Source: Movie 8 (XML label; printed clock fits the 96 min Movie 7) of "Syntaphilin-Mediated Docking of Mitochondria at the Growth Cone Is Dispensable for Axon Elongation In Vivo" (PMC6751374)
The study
The authors film mitochondria in the growth cones of single retinal axons in living, anaesthetised zebrafish embryos, about 50 to 55 h after fertilisation, and test what Syntaphilin, a protein known to tether mitochondria to microtubules, does there.

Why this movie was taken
It is an example from a snph db embryo, a maternal-zygotic double mutant for snpha and snphb, for comparison with wild type. It shows a distal retinal axon and its growth cone in the optic tract. Left panel: mitochondria (mitoEGFP, green) and the axon (red: TagRFP on the plasma membrane plus Lifeact-TagRFP on actin filaments). Right panel: mitoEGFP alone, white. Each frame is a confocal maximal projection, lateral view, anterior left, 1 min apart; clock in hours:minutes. Scale bar 5 µm.

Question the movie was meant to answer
In an axon lacking Syntaphilins, how do the growth cone's shape and position change over time, and where are the mitochondria within it?

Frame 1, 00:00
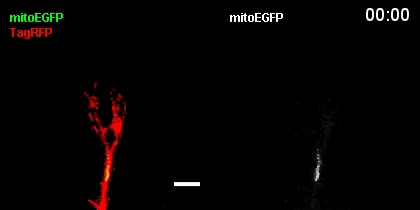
A retinal ganglion cell is steering its axon through the optic tract toward the tectum, and the tip doing the steering is the growth cone. Actin filaments there push out filopodia and thin veils, while microtubules fill the axon shaft and reach into the growth cone's central region. Mitochondria travel along those microtubules by kinesin and dynein, supplying ATP and buffering calcium. Syntaphilin is known from other neurons to anchor mitochondria to microtubules. Both zebrafish copies, maternal supply included, are missing here, so the movie can show where mitochondria settle without that tether, and how the growth cone behaves meanwhile.

At the start the growth cone is split into two arms around a small gap, spanning roughly 12 µm in length and 8 µm in width, with ragged, filopodia-like tips. One arm carries a thicker, membrane- and actin-rich swelling, so it may be the dominant one, though a single frame cannot tell. A short side process also leaves the shaft further back. The mitochondria lie in the shaft just behind the fork, as a compact cluster about 3 µm long with a fainter trail reaching toward the branch point. Both arms hold almost no mitoEGFP, so the protrusions are presumably being served from behind, perhaps by diffusing ATP or local glycolysis.

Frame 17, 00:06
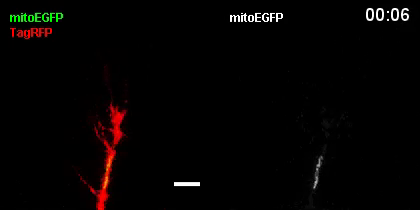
The growth cone is now resolving its fork by feeding one arm and withdrawing the other, which supports the earlier guess that the thicker arm dominates. The weaker arm shrinks progressively, losing roughly half its length, with the fastest loss near the end. The dominant arm consolidates into a dense column, its neck thickens, and by 00:06 it flares into a spiky tip with faint, thin filopodia reaching several micrometres ahead. Probably actin assembly and adhesion persist there, while myosin-driven retrograde flow outpaces assembly in the losing arm. The fork itself barely moves, so this is reshaping rather than advance. Behind it, the shaft extends a side process to about 7 µm, mostly in the last minute.

The main mitochondrial group stays in the shaft, its bright cluster spreading into a more even string about 6 µm long that stops near the fork. Mitochondria can therefore linger here without Syntaphilin, and choosing an arm needed no visible mitochondrial entry.

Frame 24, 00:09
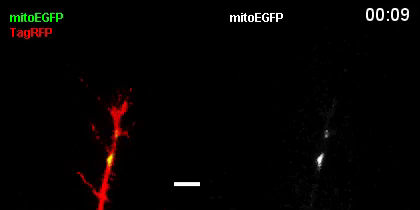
The axon is now moving mitochondria forward into the arm it has kept. The rear end of the string advances about 4 µm, fastest between 00:07 and 00:08, while its main front stalls near the fork, so the group packs into a bright cluster about 3 µm long. A smaller piece passes the fork and sits in the dominant arm's neck, roughly 4 µm ahead. Kinesin transport along microtubules extending into that arm is the likely driver; mitochondrial shortening or fission may contribute. Entry follows the arm's consolidation, so mitochondria may be reinforcing a choice already made. The cluster still halts without Syntaphilin, so another anchor, or simply idle or balanced motors, may be keeping it there.

The losing arm thins until only disconnected remnants remain visible by 00:09. The dominant arm slims into a stalk with a forked tip and a short side spike, but makes little net advance. Behind it, the shaft's side process reaches about 10 µm, then retracts to about 6 µm in the last minute, as expected of an exploratory, actin-based protrusion.

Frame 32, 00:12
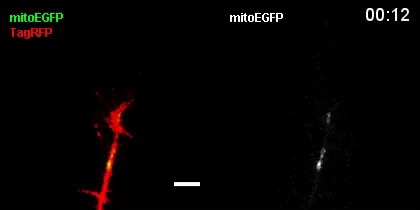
The axon has now delivered a mitochondrion into the body of the growth cone, not just the arm's neck. The small leading piece advances about 3 µm, mostly between 00:10 and 00:11, then nearly stops. That brief run is consistent with kinesin moving it along a microtubule that has reached this region. The main group stays in the shaft until 00:11, then loosens within a minute into a string about 5 µm long: a thinner part reaches forward while the brightest part slips back about 1 µm. Opposing motor pulls or mitochondrial elongation could produce this. The pause thus looks reversible rather than firmly anchored.

The growth cone rounds up rather than advances. Its forked tip fills into a wedge, then contracts to a compact body with one leading process and a longer side spike, probably through actin retrograde flow. Behind it, the shaft's side process withdraws to a stub by 00:11, then one about 4 µm long projects at a different angle, without visible mitochondria entering it.

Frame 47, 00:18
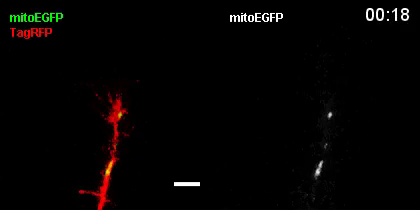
The axon is now narrowing the neck that links its growth cone to the shaft, while the growth cone keeps sampling without advancing. Two long filopodia spread in a V by 00:15, then are lost by 00:17 along with the trailing side spike. The rear of the body empties, leaving a ragged neck about 7 µm long by 00:18, with a small head bearing a fan of short filopodia. Weakened rear adhesion and actomyosin contraction could cause this, and the neck could be an early sign of collapse or simply remodelling.

The leading mitochondrion enters the base of the leading process by 00:14, slips back about 1.5 µm as that process thins, then stays in the head. The shaft group stretches to about 6 µm, then contracts by 00:18 to about 3 µm inside the thick shaft, with a faint piece left in the neck. Mitochondrial fission or divergent motor pulls are both plausible. Mitochondria thus persist in the head and shaft without Syntaphilin, yet remain mobile.

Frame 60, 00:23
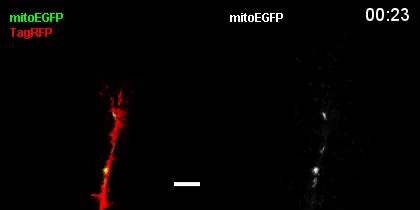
The growth cone is probing in place while its axon refills the neck, so the thinning reported earlier now looks more like remodelling than early collapse. The filopodial fan is lost by 00:19, leaving a compact head with a few changing forward processes and little net advance. By 00:23 the front part of the neck has thickened and merges into the head, perhaps as membrane and cytoplasm move back in. The shaft's side process shortens from about 4 to 2 µm by 00:20.

The neck mitochondrion appears to shuttle: it moves about 3 µm to the head's base by 00:19, pauses, then after 00:21 runs back about 4 µm, slightly past where it started, consistent with a switch from kinesin to dynein. Fission of the head mitochondrion could look similar. The head mitochondrion slips back about 1.5 µm, then recovers. The shaft group stretches rearward into a bright spot and trailing piece. Without Syntaphilin, mitochondria here still pause for minutes, but individual pieces reverse readily.

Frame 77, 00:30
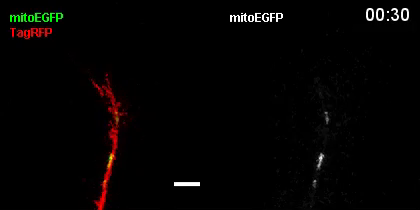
The growth cone is now rebuilding its leading edge along a new direction, turned toward the anterior side. Its head first compacts into a brush by 00:24, then sends out several processes. One becomes a straight filopodium about 8 µm long by 00:28, while a spike on the opposite side is lost. By 00:30 the base of that protrusion has broadened into a forked leading process and the head has narrowed, so membrane and actin have probably moved into the favoured direction. The front neck thins again at 00:24, so the refilling noted at 00:23 was partly transient.

Mitochondria do not enter the new process: the head mitochondrion stays at its base, stretching and dimming by 00:30. Behind it, the neck piece slips back about 2 µm by 00:26 and the bright shaft mitochondrion creeps forward until the two meet at 00:28. They separate briefly at 00:29, then form one string about 3 µm long by 00:30; such quick parting suggests they are abutting rather than fused. The trailing piece stays put. Protrusion again precedes mitochondrial arrival, and mitochondria still linger without Syntaphilin.

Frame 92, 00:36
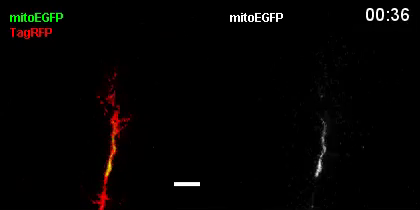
The growth cone is now abandoning its anterior turn. The forked leading process holds until about 00:32, then its base thins and the anterior branch breaks into faint remnants. A straighter process, aligned with the shaft, extends to about 8 µm by 00:33, then shortens somewhat. Membrane and actin gather in the head behind it, which sprouts short spikes on the opposite side by 00:36. Probably the anterior process never gained firm adhesion or stable microtubules, so the turn noted at 00:30 was exploratory.

Meanwhile, the shaft appears to receive more mitochondria from the soma side. The string joins the trailing piece by 00:32. Between 00:33 and 00:34 its mitoEGFP roughly doubles and it reaches about 8 µm in length, while the head mitochondrion and the axon's TagRFP keep their brightness. A newly arrived mitochondrion overlapping the old ones, probably delivered by kinesin, fits this better than stretching. The rear then advances about 4 µm in two minutes, and by 00:36 mitochondria fill the neck, forming a nearly continuous string about 11 µm long into which the head mitochondrion slips back. None clearly enters the leading process.

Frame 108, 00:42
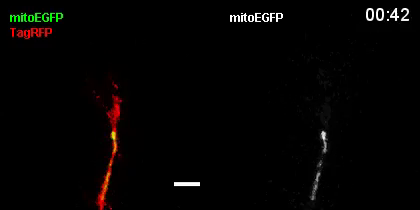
The axon first pushes mitochondria up to the growth cone, then pulls them out again while the growth cone rebuilds its head without them. At 00:37 the 11 µm string parts into a rear piece in the shaft and a bright front piece at the rear of the head. The front piece carries about five times the mitoEGFP of the mitochondrion that sat in the head before, so most of it must have come forward from the shaft. It creeps about 1 µm further, and the gap widens to about 4 µm by 00:39. Overlap of separate mitochondria would explain such quick parting as well as fission. The front piece then slips back about 3 µm within a minute, probably by dynein, and halts in the neck. The rear end next runs about 4 µm down the shaft, stretching a thinner string to about 13 µm by 00:42.

Meanwhile, the head sheds its side spikes, loosens, then condenses by 00:42 into a wedge about 2 µm further forward. Its rear narrows into a neck, and the leading process shortens, so this is remodelling, not clear advance. The head can therefore re-form without mitochondria inside, while the front mitochondrion still pauses without Syntaphilin.

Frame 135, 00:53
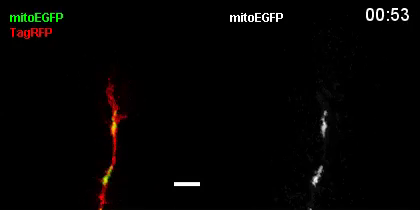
The axon has reversed the withdrawal seen at 00:42 and is sending mitochondria back into the rebuilt head. The front mitochondrion waits in the neck until 00:45. By 00:47 its leading end has advanced about 2–3 µm to a newly opened fork, and a small piece lies at the base of the posterior arm. Kinesin probably drives this run along microtubules reaching the fork, although mitochondrial stretching contributes.

By 00:49 the string has parted into a front group about 5 µm long and a shaft group, leaving about 5 µm of thin axon almost empty between them. Both groups then move little, so mitochondria can stay at the growth cone's base for minutes without Syntaphilin. At 00:51–00:52 another mitochondrion comes up from further back. By 00:53 it is gone from there and the shaft group's mitoEGFP has about doubled, so it has probably joined that group.

The leading edge first falls back about 3 µm as the head forks. After 00:49 the anterior arm fades, and the growth cone regrows a slender leading process with a posterior side spike, ending near where the tip began. The surviving arm is the one mitochondria entered early, a suggestive but not causal link.

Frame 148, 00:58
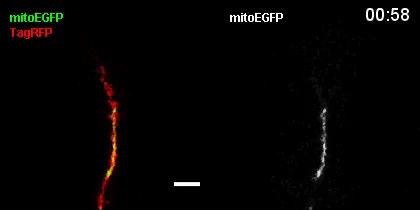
The axon is now reconnecting its two mitochondrial groups and refilling the empty stretch behind the growth cone, while the growth cone extends and leans anteriorly again. The gap stays about 5 µm wide until 00:56. The leading end of the shaft group then advances roughly 2 µm within a minute, and by 00:58 a thin, beaded string about 14 µm long runs from shaft to growth cone base. The string's rear moves only about 1 µm and its bright clusters dim, so mitochondria are probably being drawn out or dispersing by kinesin, not moving forward en bloc. Fusion cannot be told from end-to-end overlap. The front end barely advances, again halting at the growth cone base without Syntaphilin.

The posterior spike is lost by 00:55 as the leading process swings anteriorly. Its dense tip gains about 3 µm by 00:55 and keeps that ground to 00:58, although the process thins, while faint filopodia reach furthest around 00:56. The head behind has slimmed to little more than shaft width, so part of the former growth cone may be consolidating into axon. No mitochondrion clearly enters the leading process. This turn weakens the 00:53 suggestion that early mitochondrial entry marks the lasting direction.

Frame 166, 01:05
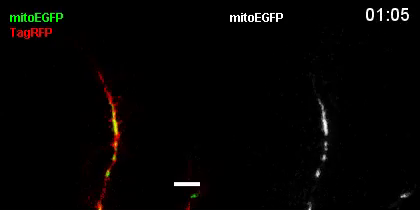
The axon is now breaking its continuous mitochondrial string into separate pieces and pushing the front one into the base of the anterior-leaning leading process. The string first condenses into a bright segment that advances about 3 µm by 01:00, probably on kinesin. It then divides, and by 01:04 a thin leading part reaches 3–4 µm beyond its 00:58 position, while the brightest part settles back about 2–3 µm; by 01:05 the leading part has itself slipped back about 2 µm. Three small pieces remain behind. This rapid separation suggests that the string included end-to-end neighbours, although fission could contribute. The rearmost of the three stays within about 0.5 µm throughout, so a mitochondrion can park for minutes without Syntaphilin.

The leading process shortens at 01:00, re-extends at 01:01 and sends out a faint, transient filopodium at 01:02, ending slender with no net advance. The anterior turn persists, and mitochondria again enter only after it forms. By 01:05, part of another labelled axon, carrying a mitochondrion, appears posteriorly; growth into view or a focus shift could explain this.

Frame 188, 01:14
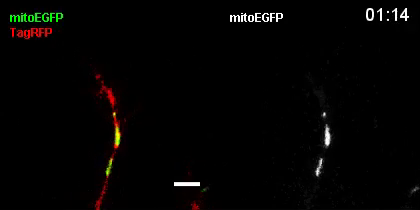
The axon is now shuttling mitochondria repeatedly into and out of the base of its leading process. The thin leading part of the string still reaches this base at 01:08, withdraws about 4 µm by 01:09, and re-advances about 5 µm by 01:11. By 01:14 most has pulled back again, leaving a compact 4 µm cluster and one small spot ahead. Such rapid reversals suggest alternating kinesin and dynein runs, with stretching and recoil of linked mitochondria contributing.

The long-parked shaft mitochondrion stays put while neighbours come and go. The small piece ahead of it drops back against it at 01:06–01:07, then leaves forward again by 01:09. A mitochondrion from further back next advances about 3 µm and abuts or fuses with it by 01:12, and the pair stretches forward 1–2 µm. Parking without Syntaphilin is thus lasting, yet passing mitochondria can touch and leave the parked one.

The growth cone keeps its anterior lean without net advance. A posterior side process comes and goes near the cluster, and a faint filopodium reaches far ahead around 01:11. By 01:14 the leading process has thickened as membrane and actin gather ahead of the mitochondria, which again do not fill it.

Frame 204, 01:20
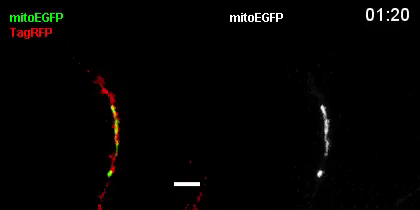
The axon is now feeding mitochondria from its shaft toward the base of the leading process, while leaving one parked behind. The small front spot advances about 2 µm by 01:15 and lengthens, a likely kinesin run. The shaft pair briefly links with the main cluster and stretches rearward about 2.5 µm at 01:16, but recoils within a minute. Its forward part then joins the cluster, leaving a compact piece about 2 µm long at the old parking site. Such easy parting favours two abutting mitochondria over the fusion considered at 01:14, although fission remains possible. That piece moves little from 01:17, so long parking without Syntaphilin recurs at the same spot, perhaps through another anchor or local crowding.

The front pieces merge or overlap by 01:18, forming a string about 10 µm long by 01:20. Its tip slips back about 1 µm as its rear extends about 2 µm, suggesting opposing pulls. The growth cone keeps its anterior lean and reshapes its ragged tip without net advance; mitochondria still stop behind it.

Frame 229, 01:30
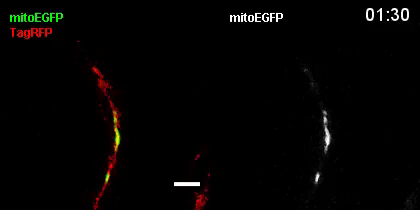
The axon is now drawing its mitochondrial string back from the growth cone's base while the growth cone extends forward without it. Until 01:23 the string's tip advances nearly 2 µm to the base of the leading process. Its rear then catches up about 2.5 µm by 01:27, packing a bright cluster there. The tip next withdraws 2–3 µm by 01:30, faster than it entered, leaving a thin neck ahead of a string about 8 µm long. A switch from kinesin to dynein, or recoil, fits this.

The parked shaft mitochondrion lengthens slightly but shifts no more than about 1 µm in ten minutes, strengthening the case for anchoring or obstruction without Syntaphilin.

After a faint filopodium reaches far anteriorly at 01:21, the dense leading process gathers, then extends about 2 µm by 01:28 and stays slender, a modest gain. Faint mitoEGFP in it at 01:30 could be a dim mitochondrion or bleed-through. Posteriorly, more of the other axon comes into view.

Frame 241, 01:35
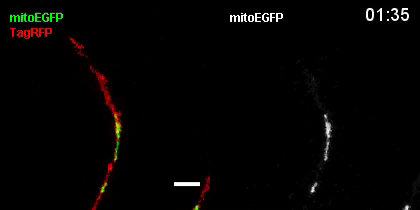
The growth cone ends the movie with its longest anterior protrusion in this interval. Its leading process first loosens and gathers into a short mass at 01:32, while faint filopodial traces persist ahead. By 01:34 the protrusion reaches about 7 µm beyond the dense tip of 01:30, and by 01:35 its end is denser, joined to a thickened head by a thin stretch. Actin assembly along an existing filopodium, followed by membrane filling, probably explains this; lasting advance is unproven.

The mitochondria stay behind. Their string compacts to about 5 µm by 01:32 as its front withdraws about 2 µm, then stretches in both directions to nearly 9 µm, consistent with opposing motor pulls. The parked shaft mitochondrion creeps about 2 µm toward the soma while a nearby shaft swelling stays put, so its anchoring or obstruction is yielding. The faint mitoEGFP noted at 01:30 never becomes a discrete mitochondrion, favouring bleed-through. Without Syntaphilin, mitochondria here still linger at the growth cone base but remain mobile.

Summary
A retinal axon explores by growing actin-based protrusions at its growth cone, while motors probably move mitochondria along microtubules behind them. From 00:00 to 00:09, this axon without Syntaphilin lost one arm of its forked growth cone and kept the other. A mitochondrion then entered the growth cone's head by 00:12 and largely remained there until about 00:36, as the head reshaped and tried and abandoned an anterior turn (00:30–00:36). More mitochondria seem to have arrived from the soma side at 00:34, and a bright piece reached the growth cone's rear at 00:37. By 00:42 these had withdrawn into the neck and shaft while the head rebuilt without them. They returned by 00:47, and another joined the shaft group by 00:53. From about 00:55 the growth cone leaned anteriorly, this time persistently. Mitochondria repeatedly entered and left the base of its leading process (01:05–01:14), joining into strings and separating within minutes. Between 01:30 and 01:35 the leading process extended about 7 µm beyond its earlier dense tip, with mitochondria still behind. Whether this became lasting advance is unknown.

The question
The movie answers partly. For this axon, the growth cone changed from a broad fork (00:00) to a compact head with short filopodia (00:18), a wedge (00:42) and a slender, anterior-leaning process (01:05, 01:35). For about 50 min its tip probed and fell back without lasting advance. It then gained about 5 µm between 00:50 and 00:55, roughly held that for half an hour while the former growth cone region slimmed to shaft width, and extended again at the end. Mitochondria lay mainly in the distal shaft and growth cone base (00:00, 00:42, 01:35). They sometimes reached the head (00:18) or the base of the leading process (01:05), but were not clearly seen in filopodia or the far tip. The mitoEGFP in view at least doubled, so the distal axon gained mitochondria overall. One mutant axon cannot show what Syntaphilin loss changes; in a wild-type movie of the same study, mitochondria also gather mainly at the growth cone's base. Dim mitochondria could be missed.

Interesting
First, mitochondria repeatedly parked in one stretch of shaft, near the cluster at 00:18 and the piece at 01:05. The later piece was released slowly, by 01:35. This suggests another anchor, crowding or a microtubule gap. I am moderately confident of the pausing, but not of its cause. Imaging microtubules, or acutely disrupting actin, would help separate these.

Second, mitochondria formed long strings, then parted within minutes (00:37, 01:16), and groups brightened when a newcomer joined (00:53). Abutting or overlapping neighbours seem likelier than repeated fusion and fission, with moderate confidence. Photoconverting one mitochondrion would show whether matrix contents mix.

Third, new protrusions usually preceded mitochondrial entry, and the final extension occurred without visible mitochondria inside it (01:35). Local mitochondria may therefore be unnecessary for starting protrusion, although mitochondria had gathered at the growth cone base before the lasting lean. In cultured chick sensory neurons, growth cones use both glycolysis and oxidative phosphorylation for ATP (PMC11037282), and in mouse cortical axons mitochondria stabilise branches rather than form them (PMC10958033). The order is fairly clear, but the independence is speculative. ATP sensors, or optically pulling mitochondria away from the growth cone base, could test it.

